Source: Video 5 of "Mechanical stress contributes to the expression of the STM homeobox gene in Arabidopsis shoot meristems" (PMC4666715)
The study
The authors alter mechanical stress in the shoot apical meristem of living Arabidopsis plants, by compression, ablation of cells or drug treatment, and image fluorescent reporters of meristem genes and of the plant hormone auxin by confocal microscopy.

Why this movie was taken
Ablating a few cells is predicted to change the stress pattern around the site. Here a meristem carrying DII-Venus-N7 is ablated. The plant was grown in vitro on the auxin transport inhibitor NPA, which gives a naked meristem without organs, then moved to NPA-free medium. DII-Venus is a nuclear auxin sensor that is degraded when auxin is present, so a brighter signal means less auxin (green). Red is not explained for this movie; in similar images of the study red dots are plastid autofluorescence. Single panel, 5 frames, from "Before" to "t24h" (hours after treatment began). Ablation was by needle or pulsed UV laser; which one, and the exact site, are not stated or marked in the frames seen. Scale bar 20 µm.

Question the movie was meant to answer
Does the auxin sensor signal change in the meristem after an ablation, and if so, when and where?

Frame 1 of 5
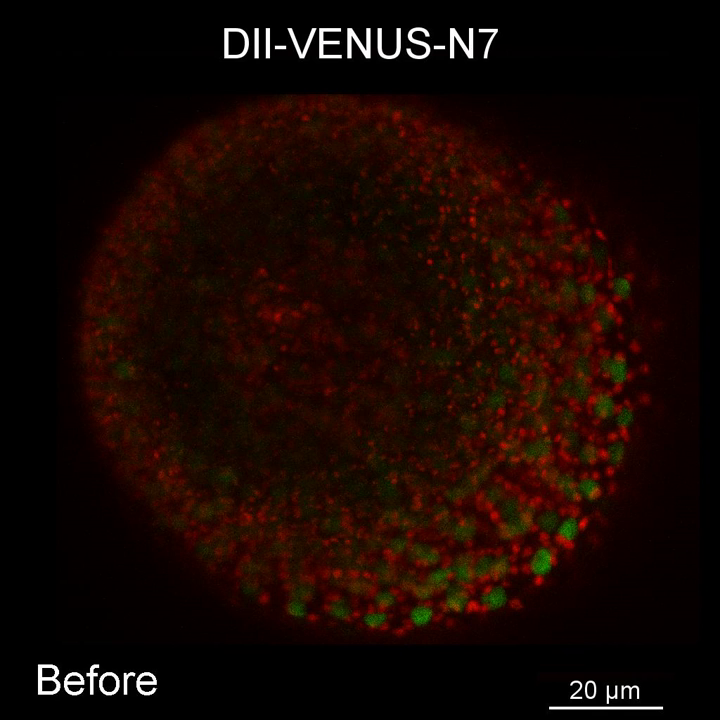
This is a living shoot apical meristem, the dome of dividing stem cells and their descendants that normally starts leaves and flowers on its flanks. Auxin sets where organs begin: PIN carriers concentrate it at particular peripheral sites, and cells there loosen their walls and grow out. NPA blocks this transport, so the plant has made a smooth, organ-free dome, nearly 100 µm across, which has since been returned to NPA-free medium. In each nucleus, auxin drives the TIR1/AFB receptors to mark DII-Venus for destruction, so a bright nucleus suggests little auxin. Killing a few cells should redirect tension in the epidermis around the gap; in other work on this tissue, PIN1 polarity responds to such stress. The experiment asks whether auxin distribution follows.

Before ablation, the dome is already uneven. Nuclei along one flank retain DII-Venus, most strongly near the edge, while those over the summit and opposite side are barely detectable, consistent with more auxin there. Weak reporter expression or a deeper focal plane could also dim them, since no auxin-insensitive control is shown. The flank cells also carry larger, brighter puncta, probably plastids, as expected of more differentiated tissue. No organ bulge or wound is visible, so this is the baseline.

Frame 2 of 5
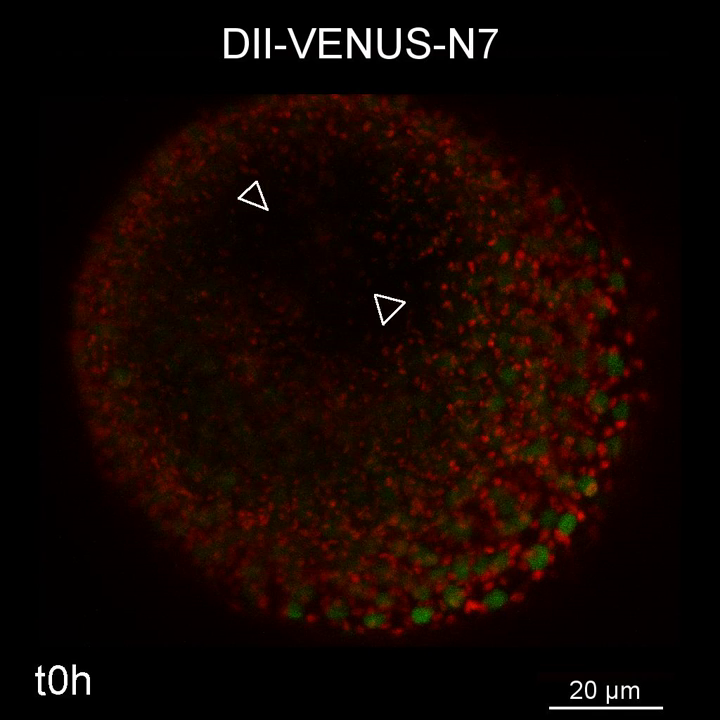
The meristem has just lost a patch of cells between its summit and one flank, and the survivors have not yet visibly changed their auxin response. Two arrowheads, about 25 µm apart, lie within a dark patch roughly 35 to 45 µm across where DII-Venus has fallen to about a quarter of its earlier level and plastid signal to less than half. Both signals drop together in one place while the rest of the dome loses only about a tenth to a quarter, as expected if cells there burst or collapsed. The loss of DII-Venus inside the patch therefore reports damage, since extra auxin would not dim the plastids. Surface collapse out of the imaged layer could contribute.

Losing turgid cells should act almost at once: the epidermis is under tension, so load that the dead cells carried should now run around the gap. The auxin sensor must lag, because PIN1 has to relocate, auxin has to move, and DII-Venus has to be degraded or resynthesised. Accordingly, the same flank nuclei keep DII-Venus in the same pattern, and none newly brightens beside the wound. This makes t0h a useful post-injury baseline for the surviving cells.

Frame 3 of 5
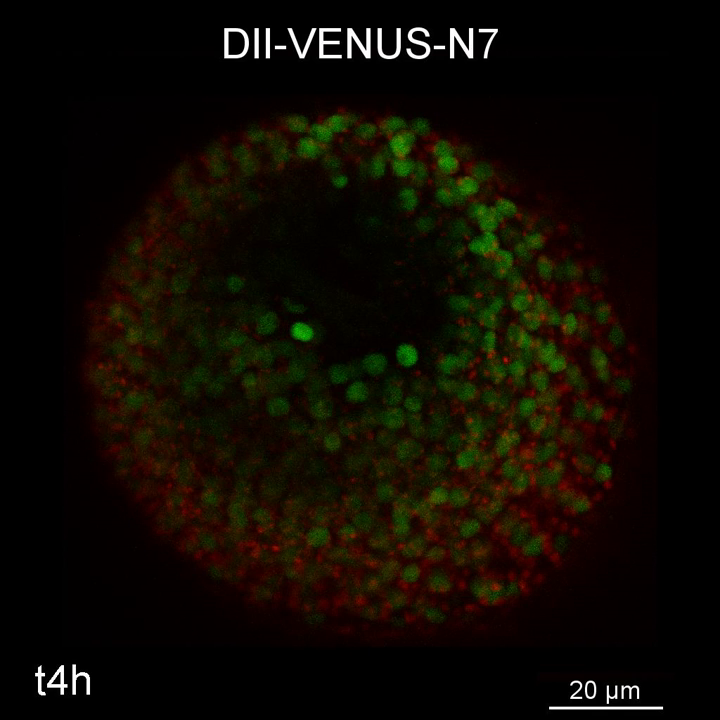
Within four hours of injury, living cells around the wound have accumulated DII-Venus, probably because their auxin has fallen. The signal has risen roughly two- to fivefold around an almost nucleus-free gap that matches the patch darkened at injury. It is brightest between the wound and the nearest flank, with two especially bright nuclei on the opposite margin. The response is uneven, weakest on one side of the gap. These cells can clearly make the reporter, so weak expression is now a less likely reason for their earlier dimness.

Continued synthesis would let DII-Venus build up once auxin-driven degradation slows. In other work, PIN1 begins to turn away from ablated cells within 2 h, even in NPA-treated meristems and several cells from the wound (PMC2957402), which could drain auxin from the wound's edge; PIN1 is not shown here. Nuclei far from the wound also brighten, about twofold, so transport recovering after NPA removal may contribute. Plastid signal falls rather than rises around the wound, arguing against a simple overall brightening. The formerly brightest nuclei at the distant edge have dimmed, but plastid signal there has halved too, so they have probably left the imaged depth and their dimming does not show an auxin change.

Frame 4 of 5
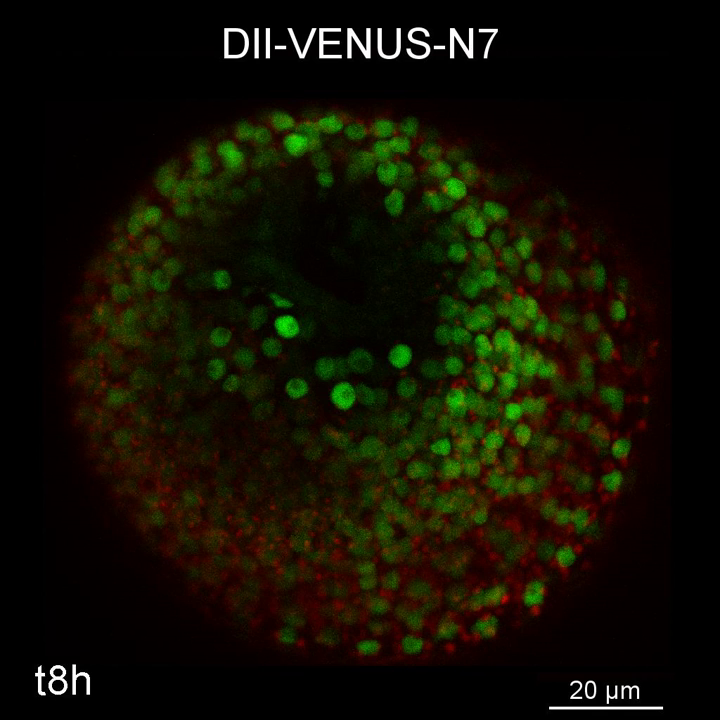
Cells around the wound keep accumulating DII-Venus between 4 and 8 hours, so their auxin is probably still low or falling. The side of the gap that lagged is catching up, with its signal more than doubling, which makes the low-auxin zone a more complete but uneven ring. At the inner margin, the two bright nuclei persist and a neighbour has joined them, while others equally close stay dim, suggesting that cells differ in auxin export or reporter synthesis.

Beyond that inner margin, farther from the wound, one sector of the dome does not brighten at all, which argues against a uniform rise. This fits auxin being redirected away from the wound, though recovery from NPA could also reshape the pattern. The nuclei at the distant edge are visible again, together with their plastids, so imaging depth probably explains most of their change since 4 h.

The gap has not closed. The bright nuclei along its inner margin are about 10 to 18% farther apart, while the dome as a whole is only about 1% larger, so the tissue at the margin has probably stretched or grown locally; a change in surface tilt could also contribute. A sliver-shaped body at the edge, faint at 4 h, has brightened about threefold and may be a crushed nucleus or the remains of a dead cell. Faint diffuse signal has also begun to build up in the gap without any plastid signal, probably from dead cells.

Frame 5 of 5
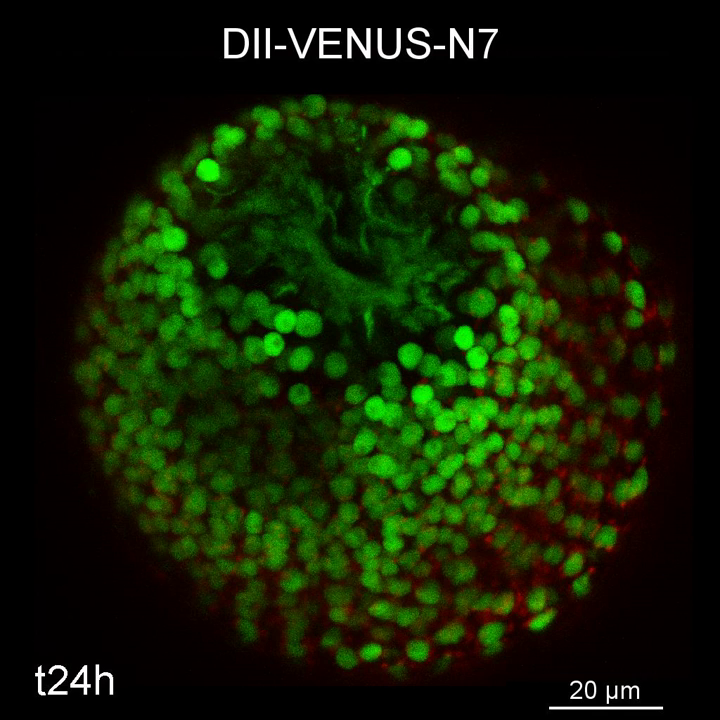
By 24 hours, DII-Venus has accumulated across most of the dome, so low auxin response is no longer confined to a ring around the wound. The largest group of bright nuclei now lies on the inner side of the gap, toward the flank that held DII-Venus before injury, where the signal has about doubled since 8 h. The slower side has filled in strongly, while the flank nearest the wound, brightest early on, has risen least. The more distant sector that was flat at 8 hours has more than tripled, which weakens the case for a purely local redistribution. Wound-driven auxin drainage may have spread, or growth and recovery from NPA may have altered auxin supply. Higher detector gain could contribute, although plastid signal does not rise and a patch just beyond the inner margin remains much dimmer than its surroundings.

The wound persists without visible regrowth of nuclei across it. Its diffuse, fibrous signal, faint at 8 h, has become about four times brighter; it is not nuclear and probably comes from autofluorescent walls and remains of dead cells. The sliver at the margin is still there and resembles this material, so it is more likely debris than a living nucleus. No organ bulge is evident.

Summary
Auxin promotes DII-Venus degradation, so nuclei retain the sensor where auxin response is low. Before ablation, this organ-free meristem held DII-Venus mainly along one flank, with little over the rest of the dome. At t0h a patch roughly 35 to 45 µm across, off-centre and marked by the arrowheads, had lost both DII-Venus and plastid signal, as expected of killed cells, while the pattern in survivors was unchanged. By 4 h, cells around the nucleus-free gap had accumulated the sensor roughly two- to fivefold, most strongly toward the nearest flank. By 8 h the lagging side had brightened, completing an uneven ring. By 24 h most of the dome carried DII-Venus, with the largest bright group between the gap and the flank that held it originally, and fibrous material, probably dead-cell walls, filled the gap.

A plausible chain is that lost cells redirect epidermal tension, PIN1 reorients, and auxin drains from the margin while new sensor accumulates. In other work PIN1 begins to turn away from ablated cells within 2 h, even under NPA (PMC2957402), which fits the timing. Neither stress nor PIN1 is shown here, and recovery from NPA could contribute, especially to the late, widespread rise. No organ emerged.

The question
Yes, the signal changes, but the movie only partly shows that ablation causes it. Between before and t0h (frames 1 and 2) the sensor is lost only inside the wound, together with plastid signal, which reports cell damage and not auxin; no surviving neighbour brightens yet. DII-Venus rises around the wound by 4 h (frame 3), forms a fuller ring by 8 h (frame 4), and spans most of the dome by 24 h (frame 5). The early bias toward the wound, and a distant sector that stays flat from 4 to 8 h, support a local fall in auxin, although more distant nuclei also brighten about twofold by 4 h. The distant edge dims at 4 h and recovers at 8 h in step with its plastids, so that change is probably focal depth. The onset of the rise falls somewhere between 0 and 4 h. One meristem, without an unablated control leaving NPA or an auxin-insensitive sensor, cannot separate wounding from NPA recovery, reporter synthesis, focus or gain.

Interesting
1. A few margin nuclei far outshine equally close neighbours at 4 and 8 h. These cells may export auxin faster, make more sensor, or be damaged. The difference is clear; its cause is uncertain. Ratiometric DII/mDII imaging with PIN1 and a viability dye would test this.

2. Between 4 and 8 h the bright nuclei along the inner margin move about 10 to 18% apart while the dome grows only about 1%. The epidermis may be pulling back from the gap or expanding locally. Nuclei just around the gap at 24 h are also slightly wider, about 3.5 against 3.3 µm farther away. I am moderately sure of the spreading and unsure of the size difference, because tilt and brightness affect both. Three-dimensional segmentation with membrane and cell-cycle markers would help.

3. A patch beyond the inner margin stays relatively dim at 8 and 24 h while its surroundings brighten. It could receive auxin drained from the margin, or express little sensor. I am moderately sure of the pattern, less of the cause, since depth may contribute. Full image stacks with mDII and PIN1, plus ablations at other sites, could show whether the patch follows the wound or belongs to the dome.

